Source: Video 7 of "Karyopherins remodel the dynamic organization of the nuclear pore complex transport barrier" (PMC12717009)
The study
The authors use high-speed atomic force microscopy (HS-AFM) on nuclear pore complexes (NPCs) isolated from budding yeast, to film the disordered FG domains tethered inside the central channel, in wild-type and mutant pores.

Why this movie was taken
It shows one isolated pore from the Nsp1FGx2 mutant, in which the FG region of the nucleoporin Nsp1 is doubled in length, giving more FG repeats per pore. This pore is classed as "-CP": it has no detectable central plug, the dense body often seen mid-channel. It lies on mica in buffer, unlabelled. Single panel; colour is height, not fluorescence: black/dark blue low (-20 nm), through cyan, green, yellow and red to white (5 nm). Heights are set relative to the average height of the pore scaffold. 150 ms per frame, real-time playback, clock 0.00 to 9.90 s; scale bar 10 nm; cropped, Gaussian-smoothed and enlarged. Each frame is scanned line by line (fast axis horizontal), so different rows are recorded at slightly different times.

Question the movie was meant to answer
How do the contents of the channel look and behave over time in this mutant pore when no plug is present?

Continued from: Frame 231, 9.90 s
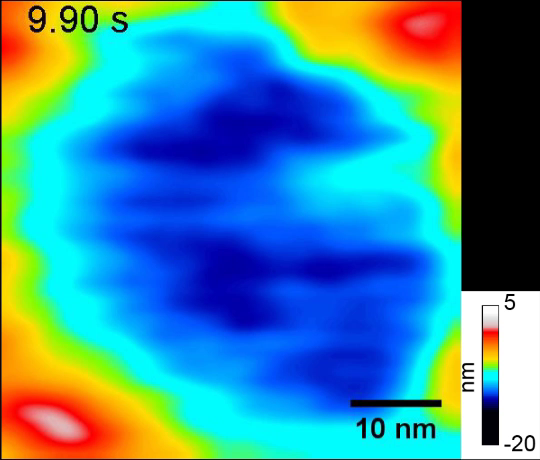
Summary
The nuclear pore's rigid scaffold anchors disordered FG chains, whose crowding and weak mutual contacts help form the transport barrier. With no energy supply here, the motion should be thermal, apart from pushing by the tip. The scaffold kept its shape for 9.9 s apart from shifts of 1–2 nm. The channel held a standing pattern: a raised cluster beside one wall, flanked by two deeper pockets. In all 67 frames the cluster stood above both pockets, by about 1.5 nm on average. Around this pattern the contents looked different almost every frame: a stub at 3.75 s, a low band at 3.90 s, a faint rise at 4.50 and 6.30 s, and broad stubs or wedges at 6.75 and 9.75 s. Pockets deepened and refilled mostly by 1–2 nm. Tethered chains are probably denser at this site and rearrange between scans. Brief mid-channel excursions, such as the crest at 9.30 s, dispersed, and the pore ended at 9.90 s with another wall-attached stub.

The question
The movie answers this largely for this one pore: the channel holds shifting, low material between deeper pockets, neither uniformly open nor evenly filled, and no central plug appears in 9.9 s. About two-thirds of the height pattern in a typical frame belongs to the standing average; the rest is mostly new after 150 ms. The pairs 3.75/3.90 s and 9.15/9.30 s show such changes. The movie cannot resolve single chains or their true speed, because lines are recorded in sequence and the tip may push chains aside. Compared with single plug-free pores in the study's other movies, this channel is shallow: its floor averages about 9–11 nm below the scaffold reference, against about 13–18 nm in a ΔFG pore and roughly 20 nm or more in a wild-type pore. That fits more FG filling, but pores also differ in width and scan size, so one of each cannot show what doubling the Nsp1 FG region changes.

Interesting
First, crowding sits at one wall site despite an eightfold scaffold. That could mean uneven anchoring, a damaged spoke or bound cargo. I am confident of the site, which is the same in each quarter of the movie, but not of its cause. Time-averaged height maps from many pores, repeated with rotated scan direction, and labelled receptors or cargo would test this.

Second, the site lasts but its shapes hardly do. After the average is removed, successive frames are only weakly alike, and the likeness is almost gone within two or three frames. A dense patch of fast-moving tethered chains would suffice, so a lasting pattern is not by itself evidence of cohesion; brief collective contacts remain possible. Faster line scans, and FG-to-SG mutants or 1,6-hexanediol, would show whether FG contacts raise the cluster or slow its changes.

Third, tight bunching at 3.75 and 9.75 s came with deeper surrounding channel, which suggests chains being drawn into the cluster. Across the whole movie, however, cluster height and depth elsewhere are essentially unrelated, so those frames may be coincidence, tilt or tip yielding. Comparing many pores at several tapping forces would test it.

